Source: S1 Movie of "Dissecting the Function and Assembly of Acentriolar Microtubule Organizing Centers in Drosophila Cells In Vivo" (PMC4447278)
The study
The authors use fly mutants that lack centrioles, alone or combined with other mutations, to ask how pericentriolar material (PCM) proteins behave without centrioles and what this means for the mitotic spindle in larval brain cells.

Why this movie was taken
Fixed Sas-4 mutant brain cells, which lack centrioles, were stained for the PCM protein Cnn; this movie follows Cnn in living Sas-4 mutant cells. The brain is from a third-instar larva, dissected, semi-squashed in PBS and imaged by spinning-disk confocal microscopy. GFP-Cnn reports the PCM protein Cnn; Jupiter-mCherry reports microtubules. Colours are assigned: GFP-Cnn is red, Jupiter-mCherry green. Three panels show the same field: left, merge; middle, GFP-Cnn alone in grey; right, Jupiter-mCherry alone in grey (single channels matched from the merge). The printed clock is in seconds relative to nuclear envelope breakdown (NEBD = 0), from -760 s to 1100 s; 94 frames, so about 20 s apart if evenly spaced. No scale bar is visible in the frames seen.

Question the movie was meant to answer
In a cell without centrioles, how do Cnn and microtubules behave over time around mitosis, and is there any relation between them?

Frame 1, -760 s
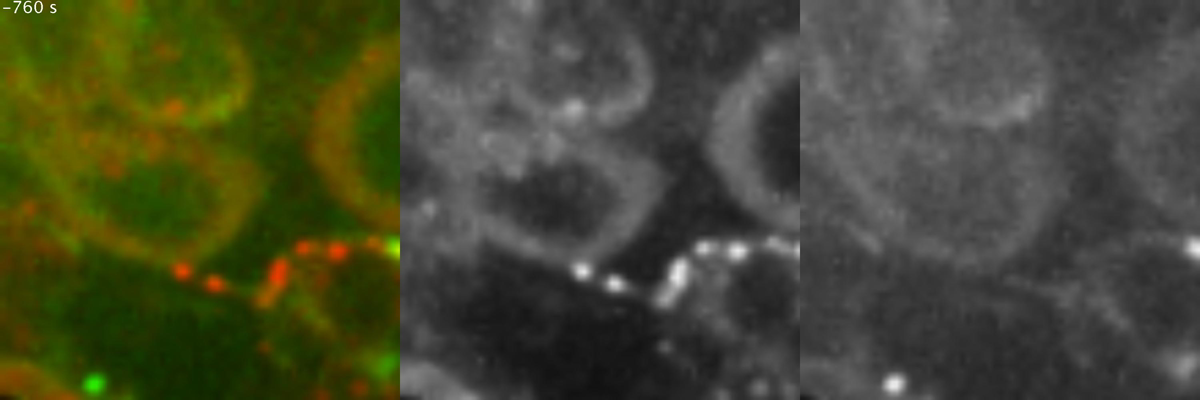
These are cells of a larval brain, where neuroblasts and their progeny normally divide with centrosomes at the spindle poles. In wild-type fly cells, centrioles recruit Cnn, and as mitosis approaches Polo kinase promotes its assembly into a scaffold that holds γ-tubulin and other PCM proteins, so each centrosome nucleates an aster. Sas-4 mutants cannot build centrioles, yet their cells still make spindles, using microtubules generated around chromatin and amplified by augmin. The experiment asks whether Cnn can still assemble without its usual platform, and whether any assemblies nucleate or merely follow microtubules.

The clock places this frame almost 13 minutes before NEBD. The central cell still has an intact nucleus, which excludes GFP-Cnn and leaves a dark interior ringed by cytoplasmic Cnn. Most of its Cnn is diffuse, with only faint, irregular patches beside the nucleus and a brighter spot near its border with the cell above. Jupiter is weak and diffuse, with no aster or spindle; a slightly stronger band of microtubules follows the lower edge of that upper cell.

The string of intense Cnn beads lies along the outside of the central cell, probably in a neighbouring cell or thin process, so I would not count them as its PCM.

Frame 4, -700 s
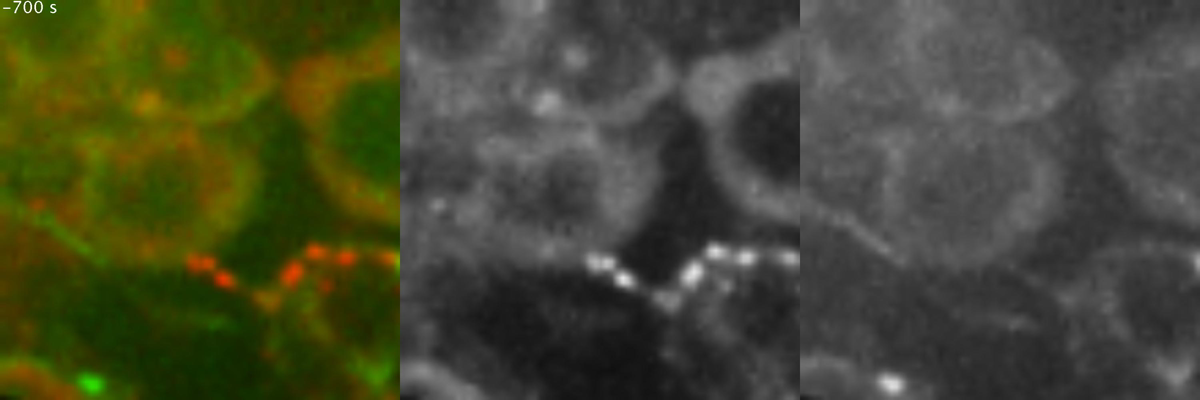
The central cell is still in interphase or very early prophase, with no lasting Cnn assembly and no microtubule array that could act as a centrosome. Two small Cnn foci show beside its nucleus at -740 s but are gone from view 20 s later. They may be unstable clusters or may simply have left the optical plane, so they don't establish that PCM is assembling. Jupiter stays diffuse around them, with no aster.

The nucleus still excludes Cnn, though less sharply at -700 s. With NEBD more than 11 minutes away, that probably reflects a different optical section rather than a leaking envelope. The cell's pointed side has become rounder, but neighbouring outlines shift too, so tissue movement or focus is likelier than mitotic rounding.

The Cnn spot in the upper cell persists while the stronger Jupiter signal near it fades, so the two do not rise and fall together here. The microtubule bundle along the central cell's lower border likewise lacks matching Cnn beads.

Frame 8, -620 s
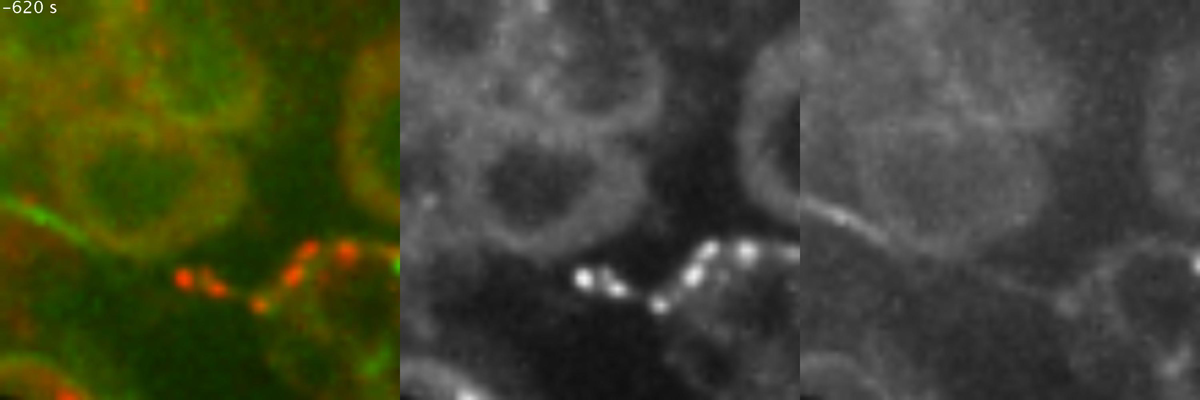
The central cell is still before mitotic entry: its nucleus clearly excludes Cnn again at -620 s, supporting the earlier reading that the blurred boundary at -700 s came from the optical section. Small Cnn foci appear at the nuclear edge at -660 s and are gone from view 20 s later, with no Jupiter focus beside them. This repeats the earlier brief appearance, so Cnn may be clustering weakly and dispersing, but clusters drifting through the focal plane would look the same. The upper cell's more durable Cnn spot has now faded too.

The bead string holds its pattern while a dark gap opens between it and the central cell, confirming that it lies outside that cell. A faint microtubule strand now continues from the bundle under the central cell past the beads toward the lower neighbour. The beads therefore probably sit in or along a thin cell process, perhaps a neurite or glial extension, though two overlapping structures remain possible.

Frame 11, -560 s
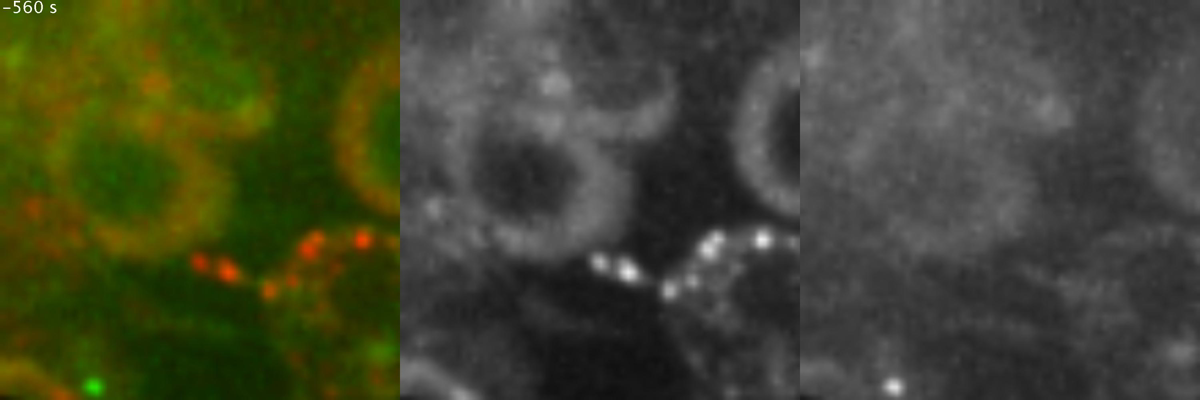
The central cell is still in interphase or very early prophase. Its nucleus keeps excluding Cnn and no microtubule array has formed. A Cnn focus appears at the nuclear edge, on the side away from the bead string, at -600 s. It is weaker at -580 s and no longer distinct at -560 s. This third brief appearance lasts slightly longer than the earlier ones, but still gathers no Jupiter signal. Cnn may therefore be forming small clusters that nucleate few microtubules before mitosis, though loss from the focal plane remains possible. A separate Cnn patch at -560 s lies near the border with the upper cell, so its owner is uncertain.

The microtubule bundle beneath the cell fades while the bead string persists. The cell outlines shift at the same time, so the bundle probably left focus rather than depolymerised. A compact Jupiter spot by the lower-left neighbour, present from the first frame to -700 s and then out of view, is back at -580 s without a matching Cnn focus. It shifts place from frame to frame, so it is a mobile body drifting through the plane, perhaps a shed midbody remnant, and not part of this cell's spindle machinery.

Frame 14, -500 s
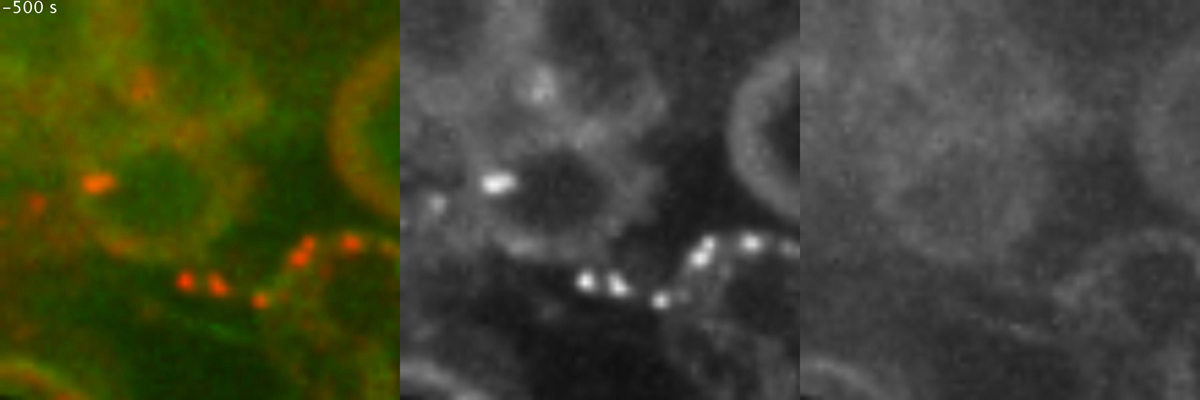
A Cnn assembly that outlasts the earlier brief foci now sits in the central cell's cytoplasm, still more than eight minutes before NEBD. It appears at the cell's edge at -540 s, stays close to the nucleus at -520 s, and by -500 s is brighter and elongated against the nuclear boundary. This favours Cnn clustering without centrioles, probably by self-association, although entry into focus could explain the sudden appearance. The elongation could be growth, two clusters meeting or movement during the exposure.

Jupiter gathers no focus or aster beside it, so a compact Cnn cluster is not yet organising detectable microtubules. Cnn may lack enough γ-tubulin or mitotic activation at this stage, but neither is labelled here. The nucleus still excludes Cnn.

A rounded, Cnn-containing swelling surrounds part of the bead string at -540 s and is gone 20 s later, perhaps a brief bleb. The compact Jupiter spot near the lower-left neighbour is also gone by -520 s, leaving its identity unresolved.

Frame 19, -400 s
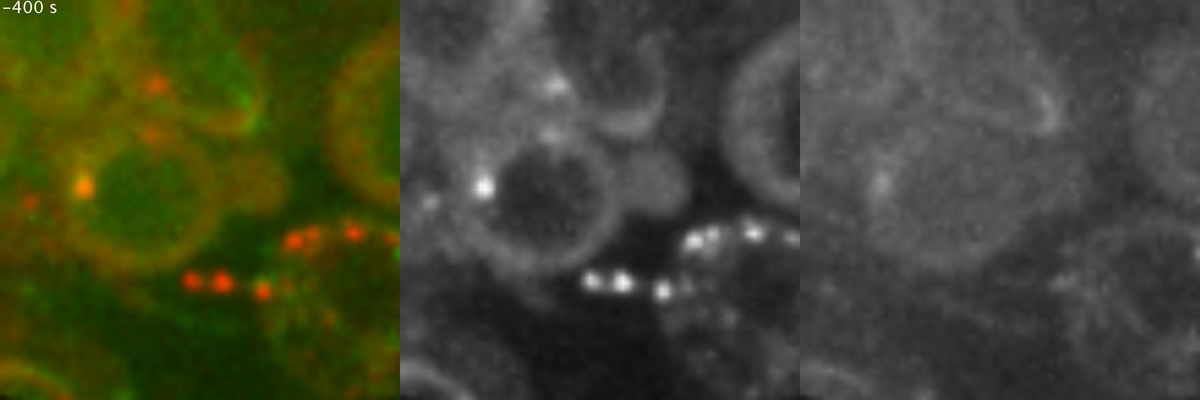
The central cell's Cnn assembly has now begun to gather microtubules, the first such pairing in this cell. The assembly persists beside the nucleus throughout and looks compact rather than elongated from -480 s, so it is more stable than the earlier brief foci. Jupiter shows no clear partner there until a focus appears abruptly at -420 s, and it holds at about the same strength at -400 s. Bleed-through is unlikely because the equally bright bead string produces no matching Jupiter spots.

Cnn therefore came first by about 120 s, counting from its appearance at -540 s. The cluster may have gained nucleating capacity as mitotic kinases such as Polo and Aurora A rose, allowing γ-tubulin recruitment, though it could also be capturing existing microtubules. Cnn altered to mimic Polo phosphorylation does build scaffolds that organise asters without centrosomes in fly eggs, but phosphorylated Cnn was not detected in mitotic Sas-4 mutant brain extracts (PMC3988887), so local activation here is a guess. A weaker Cnn patch at the nucleus's upper side has no Jupiter focus, so small amounts may be insufficient.

The nucleus still excludes Cnn, consistent with an intact envelope. The cell becomes rounder, and a Cnn-containing lobe beside it at -400 s is probably a cortical bleb.

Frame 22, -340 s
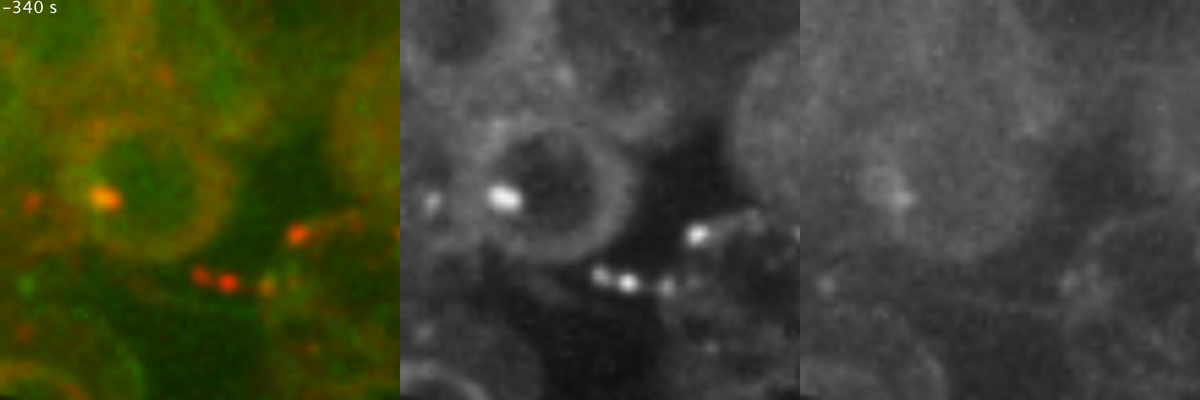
The central cell is enlarging its Cnn assembly while keeping microtubules gathered there, so the pairing is lasting rather than a chance overlap. The assembly is a single compact spot at -380 s, slightly two-lobed at -360 s and longer by -340 s. It could be recruiting cytoplasmic Cnn, or a second cluster could be joining it. Small, weak foci lie nearby along the nuclear edge, but I see none merge.

Jupiter stays concentrated at the assembly, then at -340 s becomes a small spot on the Cnn with a fainter patch toward the cell's edge. This may be a few microtubules spreading out, but no resolved aster has formed, and Jupiter does not rise in step with Cnn.

The assembly now presses into the outline of the nucleus, which still excludes Cnn. Microtubule motors such as dynein may be drawing it against the envelope, as for prophase centrosomes in other cells, though it could simply overlie the nucleus. The lobe beside the cell recedes by -360 s and is gone by -340 s, consistent with a retracting bleb.

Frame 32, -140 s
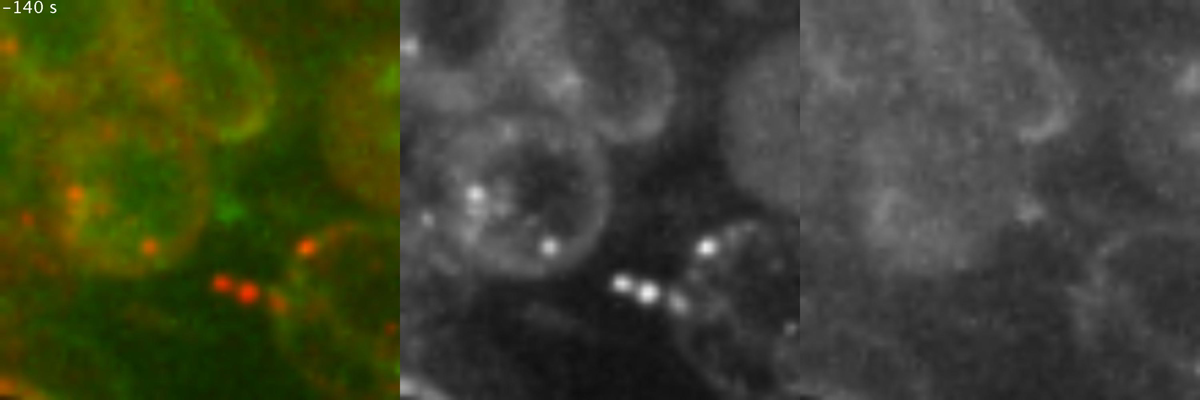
The central cell's Cnn assembly has come apart into separate foci, and its microtubules have spread with it. The assembly stays compact until -280 s, when Jupiter forms its most distinct focus yet. Cnn then bends into an arc by -240 s, stretches along the nuclear edge by -200 s and breaks into a chain by -180 s. At -140 s a cluster remains on the original side, with one bright focus farther around the nucleus and faint fragments between.

Jupiter broadens into a weak patch around and beneath the arc, so microtubules and Cnn change together. Growing microtubules, pulled by motors such as dynein on the envelope, may be stretching a scaffold that lacks a centriole to hold it. Weakening cohesion within the scaffold, or some fragments leaving focus, could contribute.

The spread resembles prophase centrosome separation, but neither piece has a resolved aster. The nuclear outline looks indented beside the arc, yet the nucleus still largely excludes Cnn, as expected before NEBD.

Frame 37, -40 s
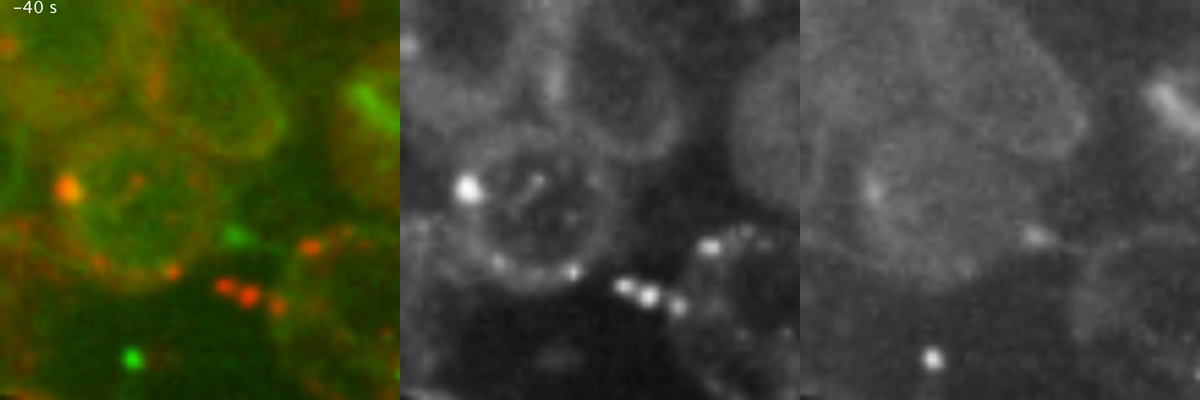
The central cell is gathering its scattered Cnn back into one dominant assembly just before NEBD, so the break-up in my last note was not lasting. The cluster of foci on the original side draws together by -100 s. The resulting assembly grows larger and brighter through -40 s as nearby fragments fade, so it is probably absorbing them and recruiting cytoplasmic Cnn, though some could have left focus.

Jupiter changes from a broad patch to a spot on the assembly, clearest at -60 to -40 s. Minus-end-directed transport along microtubules could be pulling fragments inward, while Cnn self-association holds them together. The smaller focus around the nucleus persists without a comparable Jupiter spot, so the two sides remain unequal.

The nucleus still largely excludes Cnn. A short Cnn rod across it at -40 s may lie over the envelope or in a fold.

A rounded neighbour with no Cnn-free nucleus in view builds a strong Jupiter band without a matching Cnn focus, so microtubules can bundle without visible Cnn there.

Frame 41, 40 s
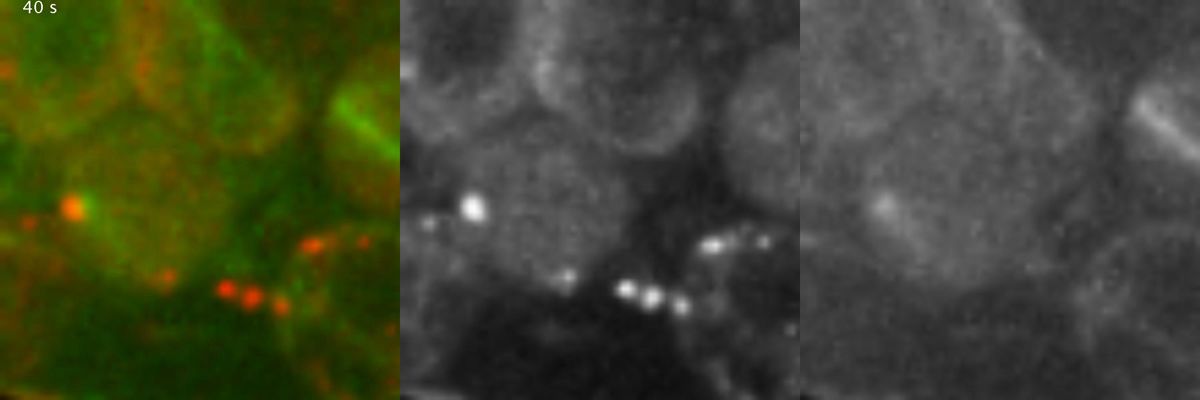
The central cell has entered prometaphase: its nuclear envelope loses its barrier function between -20 and 20 s, matching the clock's zero. Cnn is excluded from the nucleus at -20 s, seeps in by 0 s, and is even across the cell from 20 s. The short Cnn rod breaks into dots and vanishes as this happens, which favours it having been on the envelope or in a fold.

The dominant Cnn assembly survives as one compact body, so it does not depend on an intact envelope to anchor it. Jupiter beside it fluctuates, then by 40 s forms a focus on its inner side with a streak running into the cell. These microtubules are probably reaching into the space now open around the chromosomes, which are unlabelled, though chromatin-driven microtubules could be joining the focus. No bipolar spindle is visible yet.

The smaller foci at the cell's opposite edge still gather no clear Jupiter. The rounded neighbour keeps its strong microtubule band without a visible Cnn focus.

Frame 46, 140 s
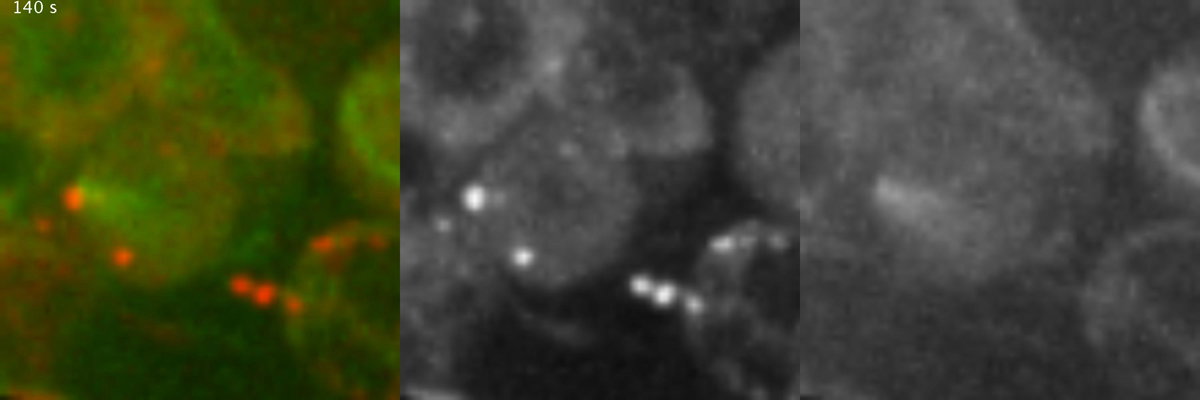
The central cell is building a half-spindle-like array from its dominant Cnn assembly, showing that a Cnn body without centrioles can sit at a microtubule focus. Jupiter remains mainly a focus until 80 s, then becomes a wedge by 100 s and a stronger bundle fanning toward the cell's middle by 120 to 140 s. Microtubules nucleated at the assembly are probably being stabilised and amplified near the unlabelled chromosomes, though chromatin-driven microtubules focused by motors onto the Cnn would look the same. No opposite pole is visible.

The smaller Cnn cluster at the cell's edge tightens into one focus by 80 s, moves inward by 120 s, then shifts quickly toward the dominant assembly by 140 s. It gathers no clear Jupiter of its own, so it may be cargo pulled along microtubules too sparse to resolve, rather than a second pole.

In the rounded neighbour, the microtubule band becomes weaker and curved, through reorganisation or a change of optical section.

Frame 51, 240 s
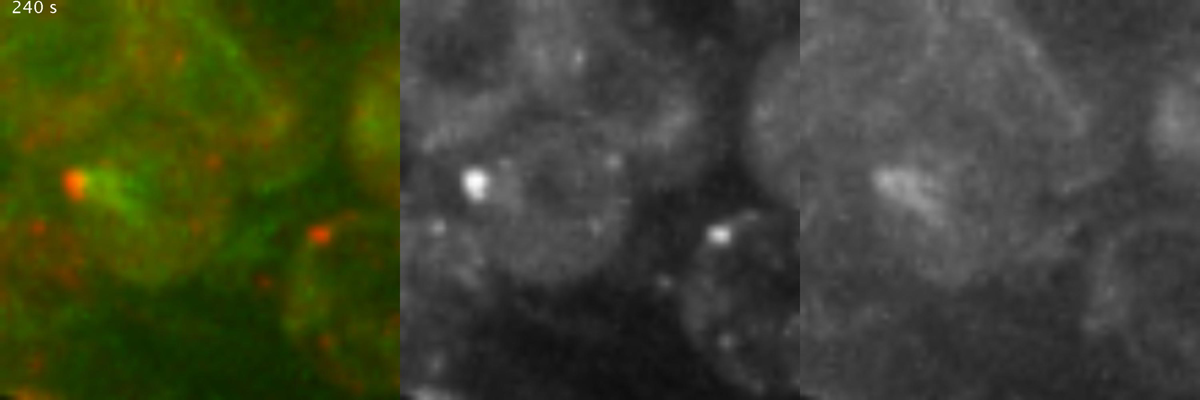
The central cell is strengthening its one-sided microtubule array, which still converges on the dominant Cnn assembly. Jupiter is patchy at 160 to 200 s, then forms a brighter, tighter bundle with resolvable strands by 220 to 240 s. It reaches toward a Cnn-poor area near the cell's middle, probably where condensed chromosomes exclude Cnn, which would suit a half-spindle contacting chromatin.

Two small Cnn foci sit just inside the assembly at 160 s. By 180 to 220 s the assembly has an inward projection and then lobes, and it is more compact at 240 s. Minus-end-directed transport along the bundle is probably delivering Cnn fragments, though fragments shed from the assembly and recaptured would look similar.

The second Cnn focus shifts away from the assembly by 160 s and is gone at 180 s, which weakens my cargo reading. The external beads fade too, so it may have left focus rather than dispersed. Only faint, flickering Cnn dots mark the opposite edge, without a Jupiter focus or visible second pole.

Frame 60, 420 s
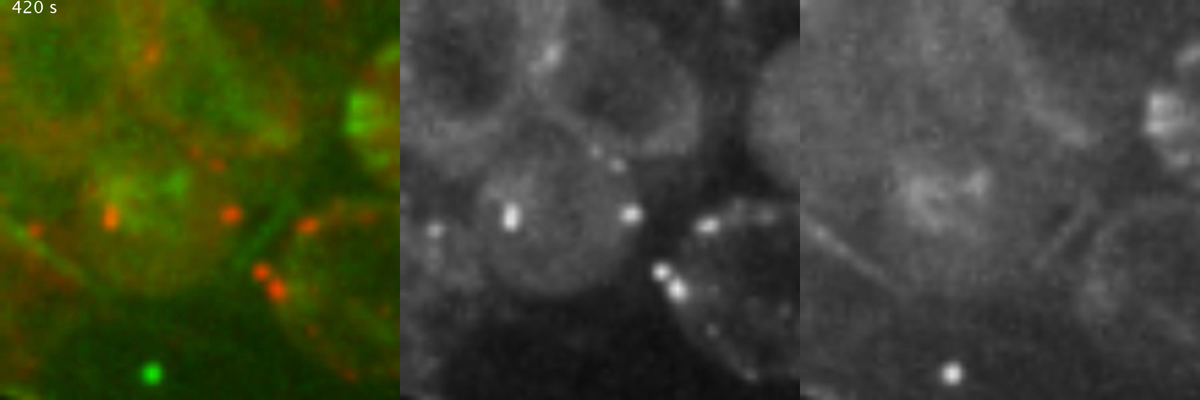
The central cell is remodelling its one-sided array, and a second group of microtubules forms away from its main Cnn body. Jupiter still fans from the dominant Cnn assembly through 320 s. A second Cnn focus stands just beneath that assembly from 260 s, where it bulged at 240 s, and brightens as the main one dims, until they look about equal at 360 s. Their combined signal stays roughly steady to then, which suggests a scaffold without centrioles being split, though arrival from another plane is not excluded. Both look irregular at 400 s. At 420 s a single elongated body lies farther inside the cell, with diffuse, probably out-of-focus Cnn beside it where Jupiter is strongest, so the two signals are not yet clearly apart.

Jupiter shortens to a focus by 360 s, then becomes a branched array by 420 s, with a separate patch near the cell's middle from 380 s. A bright Cnn focus lies beside this patch at 380 s, but the patch strengthens without one at 400 to 420 s. Chromatin- and augmin-driven microtubules may now be contributing more, though a tilted array would look similar.

Small Cnn foci flicker along the opposite side from 260 s, and a bright one stands at that edge from 400 s. None keeps a clear Jupiter partner, so there is no convincing second pole. The external beads brighten too, so the bright one may have entered focus.

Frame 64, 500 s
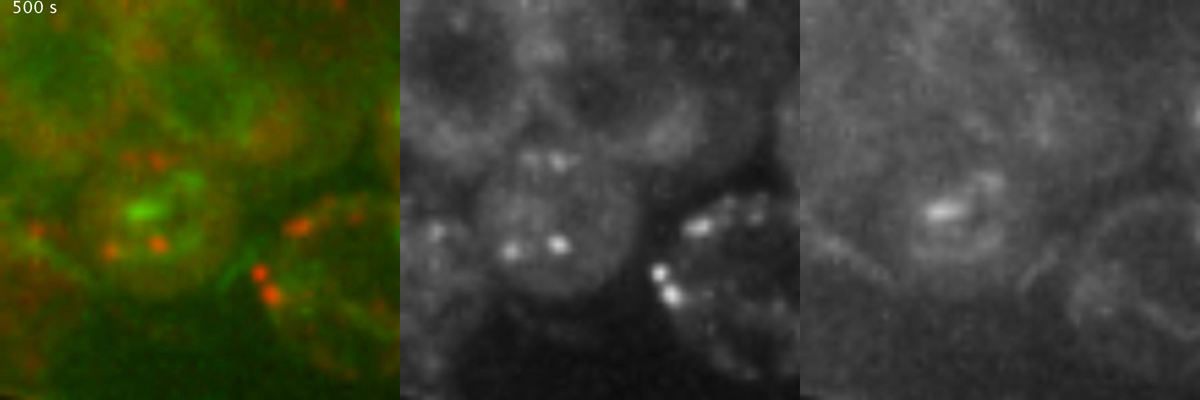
The central cell is scattering its Cnn into several foci while its microtubules draw together into a short, bright bundle near the cell's middle. The elongated Cnn assembly tilts by 440 s and resolves by 460 s into a bright focus with a weaker partner. By 480 to 500 s two foci lie apart along the cell's lower side. Weak scaffold cohesion and pulling by several microtubule groups could split it, though rotation could separate foci previously seen end-on.

The bright bundle carries no sharp Cnn focus. Its outer end, though, on the side of the old assembly, stays covered by diffuse Cnn that is denser than the surrounding cytoplasm, probably a Cnn body just out of the plane. A Cnn-organised end is therefore not excluded. A second microtubule patch beyond the bundle shows no Cnn, and a curved strand runs close past both lower foci. Chromatin- and augmin-driven microtubules, bundled by motors, are probably contributing, but nothing here separates them from microtubules made at Cnn.

The bright opposite-edge Cnn focus dims at 440 s and is gone by 460 s, so it was no stable pole. A Cnn pair at the upper border by 500 s also lacks Jupiter. No bipolar spindle is visible eight minutes after NEBD. That is slow even for a cell without centrioles: an asl mutant neuroblast filmed in the same study becomes bipolar in about four to five minutes.

